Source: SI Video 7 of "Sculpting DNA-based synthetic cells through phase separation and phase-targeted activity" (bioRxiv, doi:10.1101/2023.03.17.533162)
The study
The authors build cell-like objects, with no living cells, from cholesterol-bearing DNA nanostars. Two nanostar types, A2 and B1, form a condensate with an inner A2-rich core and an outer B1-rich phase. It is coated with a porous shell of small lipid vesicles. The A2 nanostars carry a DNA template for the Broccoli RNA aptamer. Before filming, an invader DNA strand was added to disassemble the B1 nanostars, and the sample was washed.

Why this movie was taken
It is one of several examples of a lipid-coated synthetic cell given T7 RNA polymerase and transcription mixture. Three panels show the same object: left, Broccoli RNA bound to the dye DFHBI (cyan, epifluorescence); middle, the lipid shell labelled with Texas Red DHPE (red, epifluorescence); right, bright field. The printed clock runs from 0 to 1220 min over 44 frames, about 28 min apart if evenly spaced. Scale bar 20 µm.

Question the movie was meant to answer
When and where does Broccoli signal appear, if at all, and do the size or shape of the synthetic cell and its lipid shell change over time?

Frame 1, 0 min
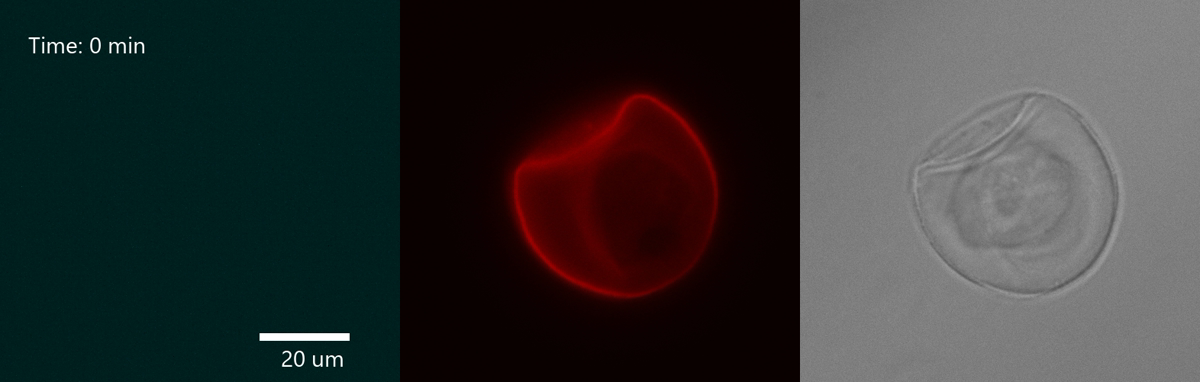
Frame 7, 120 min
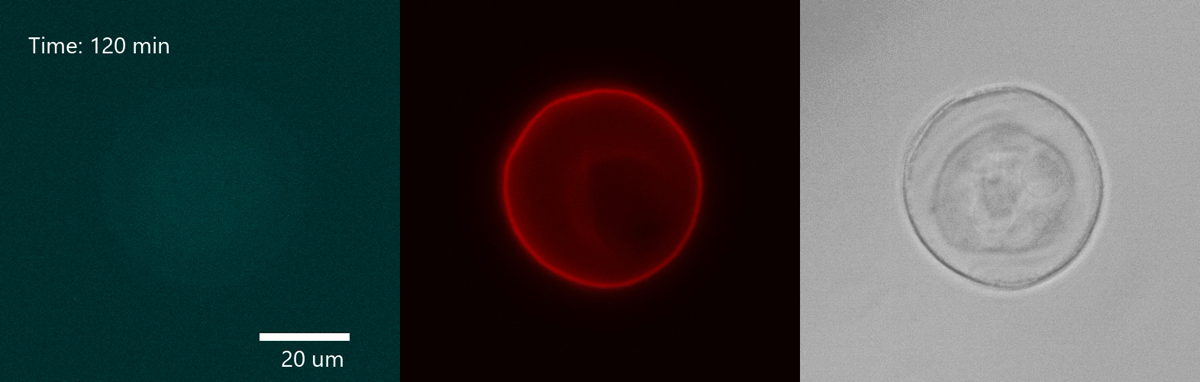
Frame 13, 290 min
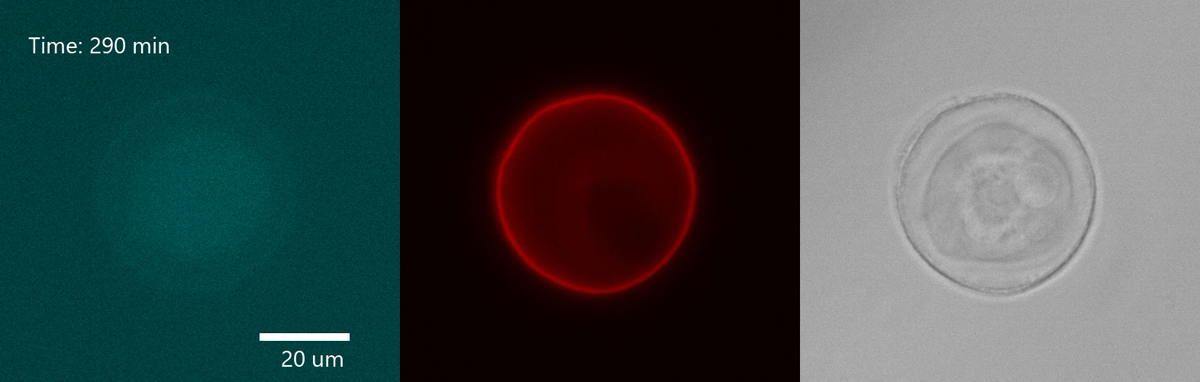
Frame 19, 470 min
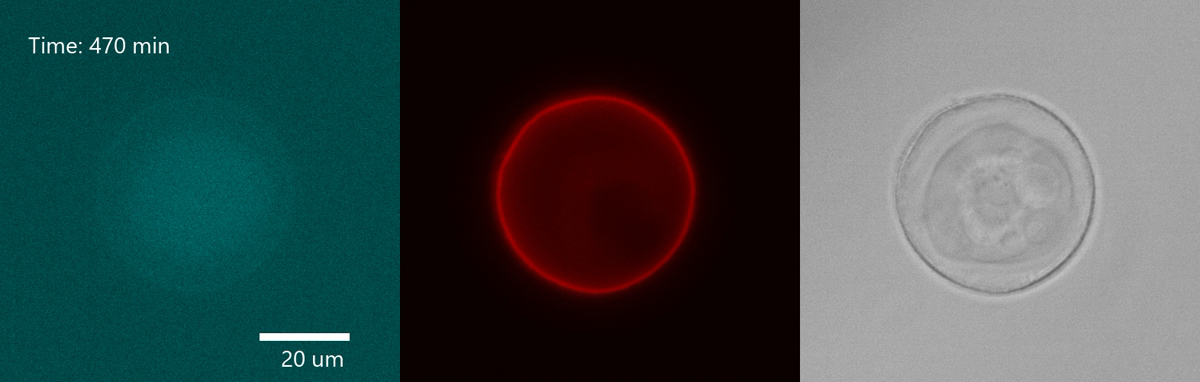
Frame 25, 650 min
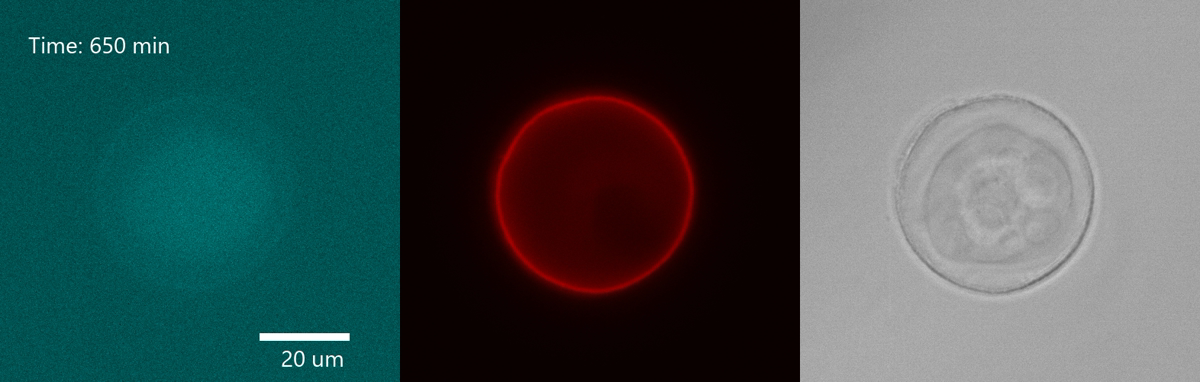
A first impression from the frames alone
The collapsed vesicle shell reinflates slowly, then quickly, possibly by an elastic snap-through. Frames: the dent is deep at 0-60 min, shallower but still sharp at 80 min, and gone by 120 min, leaving a round shell of nearly unchanged width (about 44 um). Most of the recovery falls in the last 20-40 min. Established knowledge: a buckled elastic shell resists until a threshold and then pops out, whereas a limp fluid membrane should round up smoothly. Inference: the vesicle coat may behave as a thin elastic sheet with a preferred spherical shape, re-expanded once internal pressure or slow water and solute entry passes a threshold. A porous shell holding enough pressure to do this is unexpected. RNA, its counterions, residual DNA polyelectrolyte and equilibration with the transcription mixture are all possible drivers.

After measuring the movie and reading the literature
Dented synthetic cell reinflates gradually, without proven snap
In this one lipid-coated DNA synthetic cell a large dent fills out over about two hours, faster towards the end but through a visible shallow intermediate, and the authors already show and explain the reinflation as swelling from within.

Cause and shell mechanics are untested here: this is one dent in one cell, imaged every 20 min, and I found no imaged no-polymerase control.

Etching the outer DNA phase leaves this synthetic cell with its lipid coat collapsed on one side. In transcription mixture the dent fills out and the shell becomes round. That part of the observation is real. The sudden late recovery is overstated.

The frame at 100 min was missing from the sheets the first reader was given. It shows a shallow lens left on one side of the dent, 1-3 um deep, while the other side is already flush. Shell-ridge depth is 8.6, 7.9, 6.6, 5.3 and 4.2 um from 0 to 80 min and zero at 120 min. Volume estimates recover by 181, 302, 579 and 711 cubic um per interval, then 524-873 between 80 and 100 min, depending on how the lens is modelled. About a third of the volume returns after 80 min. Perimeter and radius hardly change, so the coat keeps its area while its contents expand.

Some measurements favour the first reader. Recovery does accelerate, and one section-area measure puts its fastest step at 80-100 min, more than twice the next, though that trace misses the faint lens. The side that closes first shows steadily growing steps without a break. A whole-dent snap-through is therefore unsupported; a brief local pop cannot be excluded, and gradual closing does not distinguish an elastic from a limp coat.

Of two other transcribing cells, one rounds and one does not. SI Video 5's shallow dents fade in about 40-60 min, before much Broccoli appears. SI Video 6 grows about 12% in area by 380 min yet keeps its main dent for 1220 min despite a higher core signal. These argue against one shared RNA threshold, with the caution that display scales may differ.

The paper already reports the event. Figure 4d shows this same cell before and after, and Figure S8a adds later times. The authors propose transient osmotic pressure from transcript, and uncoated cells swell too, so a pressure-tight lipid shell is not required. In Figure 2e iii another dented shell rounds within half a minute as DNA is released. Gradual osmotic inflation of enzyme-treated DNA droplets is also known (PMC10275875).

What remains is the early time course of one dent. Faster 3D imaging, with and without polymerase, would be needed to say more.

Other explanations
1. Elastic snap-through. Whole dent: against, 68% depth-independent check aside, about two thirds of the volume is back before 80 min and a shallow intermediate exists at 100 min. For: the 80-100 min interval is the fastest by most measures, and sub-20 min pops are unresolved. Whole-dent snap about 5%; a small local terminal pop about 15%. Smooth closing does not rule out elasticity, since a volume-controlled elastic shell may unbuckle gradually.
2. Dent turning or drifting out of view: against, stable core pattern, sharp shell, shrinking lens; out-of-plane tilt untested, early tilt may bias frames 1-4. Under 5%.
3. Equilibration with transcription mixture (from 0.3 M NaCl/TE into double-ratio kit mixture): for, SI Video 5's early rounding; against, here the rate grows for 80 min. About 35% as main contributor; not tested.
4. Residual B1 fragments: against, three washes after 30 min etching; not excluded. About 10%.
5. One core-RNA threshold shared by all cells: against in 2 of 2 comparison cells, subject to display scaling. Under 10%.

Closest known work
Nearest, opened: the source preprint 10.1101/2023.03.17.533162 (no PMC id seen): same cell, same reinflation, osmotic reading. Left as new: only the 0-120 min dent time course, in one cell. PMC10275875 (opened): DNA nanostar droplets cut by enzymes grow vacuoles linearly in radius through osmotic pressure of trapped fragments, with droplet swelling; same gradual enzyme-driven inflation in a leaky DNA material, no lipid coat or dent. Openings only, not opened: PMC12874633 (hollow microgels) and PMC12012692 (single-concave elastomer shells) on dent formation; PMC7231318 on thin-shell capsules. Seven searches of titles and abstracts returned no paper on snap-back of a vesicle coat; this is not evidence of absence.

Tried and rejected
Threshold contours: blind to this dent because of out-of-focus light, though they detect SI Video 6's dent. Bright-field automatic tracing jumps to core edges in several frames, so its volumes were discarded. Single-ridge red tracing misses the faint lens at 100 min, so it was replaced there by excess red over the round frame. Red brightness not used, apparently normalised. Proportionality of volume rate to Broccoli not promoted: 5 intervals, and SI Videos 5 and 6 do not follow it.

